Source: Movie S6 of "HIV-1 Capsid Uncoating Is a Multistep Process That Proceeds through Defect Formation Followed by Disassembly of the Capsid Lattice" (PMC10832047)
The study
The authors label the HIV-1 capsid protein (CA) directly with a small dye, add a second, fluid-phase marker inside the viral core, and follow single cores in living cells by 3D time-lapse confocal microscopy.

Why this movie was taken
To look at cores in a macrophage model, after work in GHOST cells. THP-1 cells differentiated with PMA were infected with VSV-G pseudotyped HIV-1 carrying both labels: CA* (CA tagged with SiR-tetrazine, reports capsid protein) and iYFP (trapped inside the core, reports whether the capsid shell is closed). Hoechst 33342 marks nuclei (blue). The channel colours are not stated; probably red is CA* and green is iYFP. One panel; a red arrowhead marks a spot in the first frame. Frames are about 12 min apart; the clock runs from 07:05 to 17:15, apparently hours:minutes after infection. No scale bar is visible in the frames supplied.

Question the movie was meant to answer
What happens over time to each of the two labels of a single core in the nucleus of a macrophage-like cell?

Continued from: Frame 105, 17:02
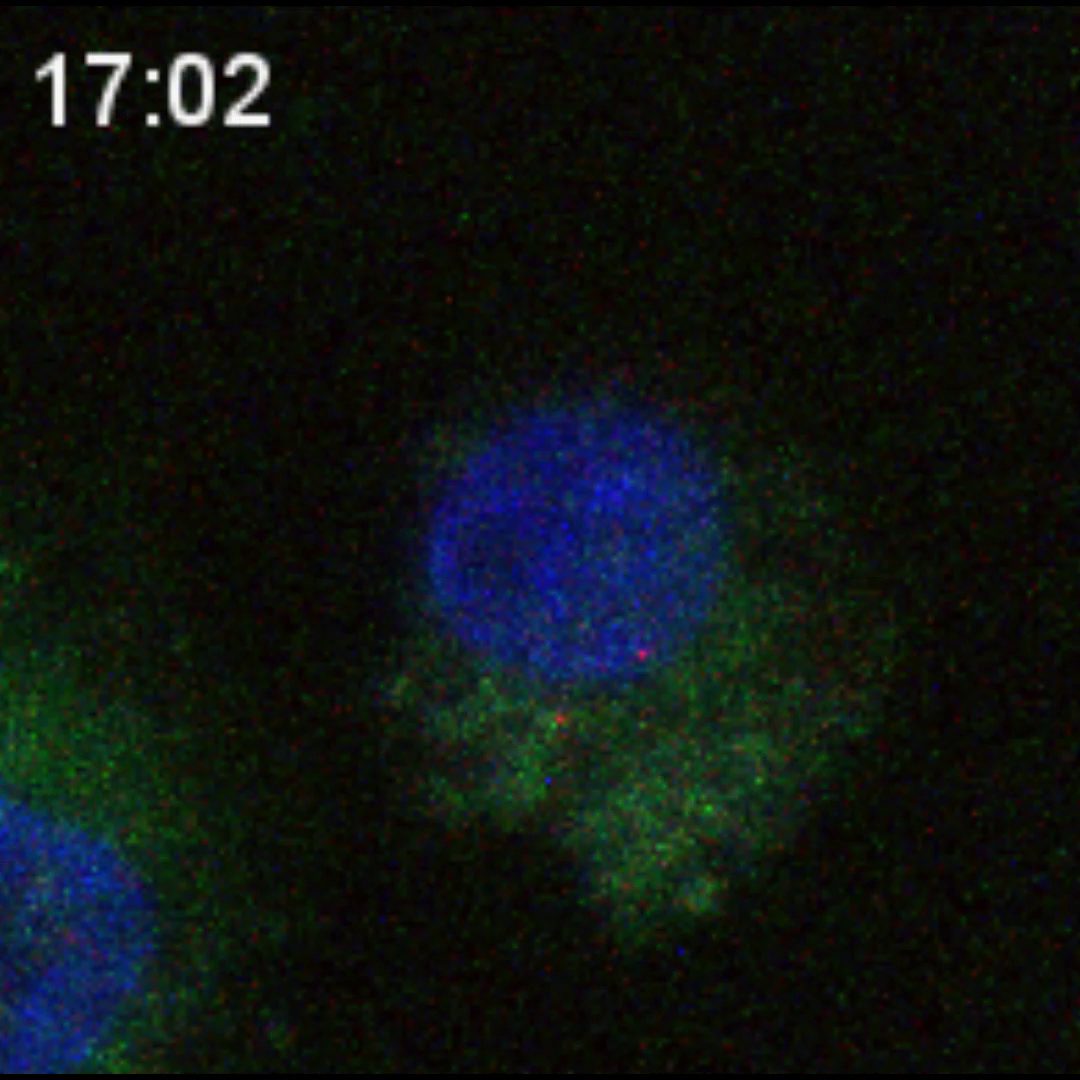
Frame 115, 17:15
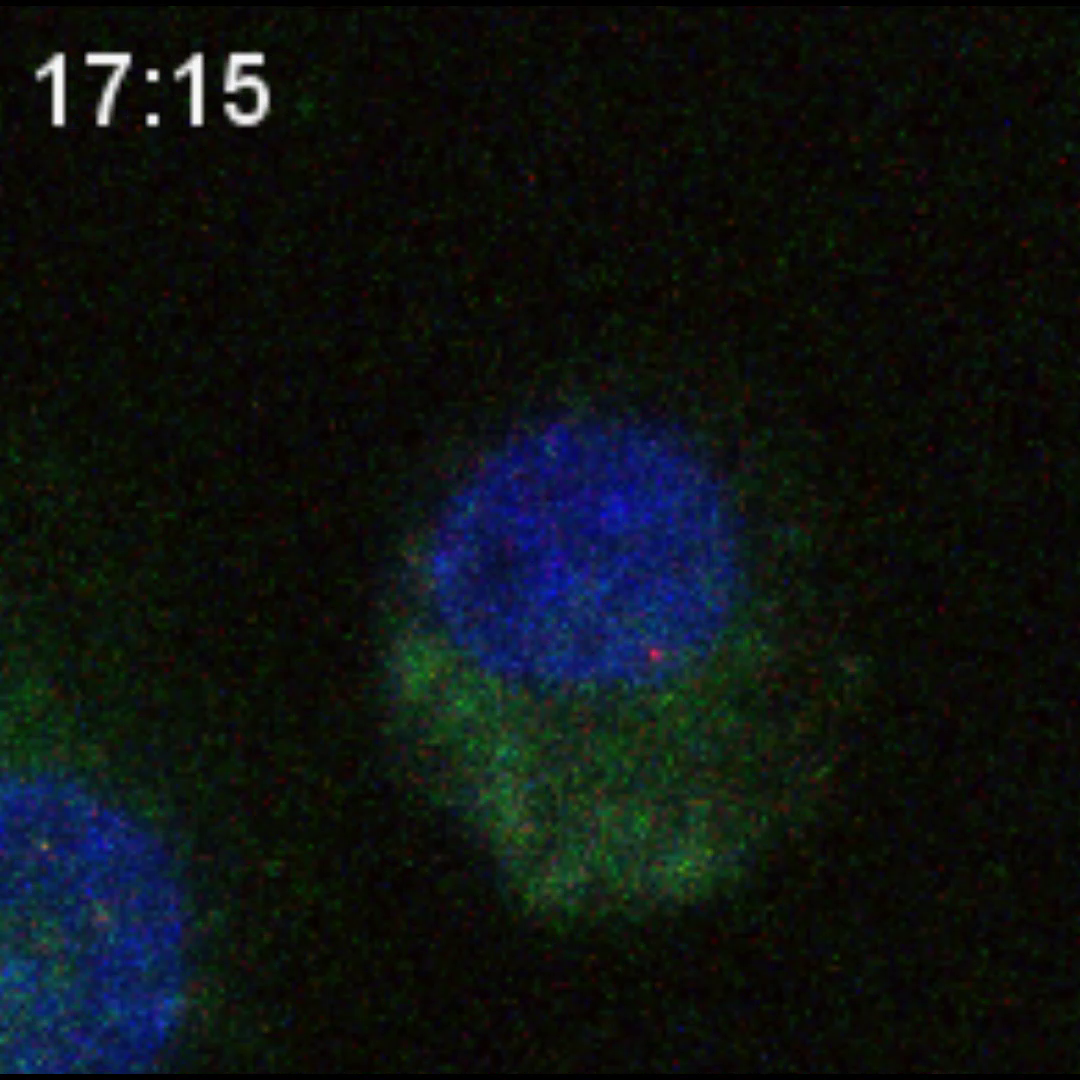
The marked core's CA lattice and iYFP stay lost: neither label forms a compact spot at its place in the chromatin, now 63 minutes after CA* vanished and 75 minutes after iYFP did. After more than 8.5 hours as a closed shell in the nucleus, the core thus seems to have opened, kept its lattice for less than 25 minutes, and come apart. Long stability followed by abrupt failure suggests a late trigger, possibly growing viral DNA straining the shell; the movie does not show that DNA. In purified capsids, opening is likewise the slow step and lattice collapse follows quickly (PMC6039174).

The iYFP-rich rim particle remains bright, still without CA*, and keeps its place relative to the nucleus, which hardly turns. It has therefore kept its contents enclosed. In the neighbouring cell, two spots over the nucleus appear to carry iYFP with weak CA*, possibly closed cores. If so, both labels are still detectable, and uncoating is decided core by core.

The cytoplasm's two lobes merge into one, and the iYFP-rich particle seen there at 17:02 is gone, consistent with movement or a focus change.

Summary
The HIV-1 capsid is a CA lattice enclosing the viral genome and enzymes; it holds iYFP only while it has no large gap. In this macrophage-like cell, one core apparently stayed closed inside the nucleus from 07:05 to 15:47. Its iYFP and CA* fluctuated, but iYFP never disappeared and recovered from each dip. The core usually moved with the rotating nucleus, so it was probably tethered, perhaps to chromatin or a CPSF6-rich speckle.

At 16:00 iYFP had fallen to background while CA* stayed near its usual strength: the shell had ruptured with its lattice largely in place. From 16:12 to 17:15 neither label formed a spot there, so the lattice probably came apart between 16:00 and 16:12. CA* had declined only slightly over the preceding hours, so its sudden loss is unlikely to be bleaching. An iYFP-rich rim particle was still bright at 17:15, so general iYFP bleaching is unlikely too. In other work, reverse transcription leads to breakage of the capsid (PMC8466977); that cause was not visible here.

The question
Answered for this one core. It keeps both labels for 8 h 42 min, loses iYFP between 15:47 and 16:00, and loses CA* between 16:00 and 16:12. That is integrity loss followed by uncoating, both apparently in the nucleus, less than 25 minutes apart. The authors' GHOST-cell movies show the same order. In HeLa nuclei, other work puts half-loss of CA about 8 minutes after rupture (PMC13223229).

The intermediate, CA* without iYFP, rests on a single time point. The projection also cannot fully exclude that the core left focus at 16:12, though it stayed missing for 63 minutes. Faster sampling, intensity traces through the z-stack and more cores are needed to measure the delay and show what is typical.

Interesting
1. The nucleus repeatedly rotates, and often the core and a rim particle turn with it while the cytoplasm lags. Cytoskeletal forces may turn the nucleus while the core stays tethered. I am fairly confident of rotation, less so of the tether. Track chromatin landmarks in 3D, perturb actin, microtubules or dynein, and disrupt CPSF6 binding.

2. An iYFP-rich rim particle with no visible CA* seems to persist for hours, although its identity across every frame is uncertain. It cannot be an opened lattice, which would have lost iYFP. It may be a closed core with too little CA* to see, stalled at the envelope, or unfused virus in an endosome that moves with the nucleus; confidence is low. Label nuclear pores, lamin and endosomes, and follow particles from entry.

3. At 17:15 two spots over the neighbouring nucleus appear to carry iYFP and weak CA* after the marked core has lost its own. Uncoating may be timed core by core, perhaps by reverse transcription; confidence is low. Track many cores with and without nevirapine, and label viral DNA.

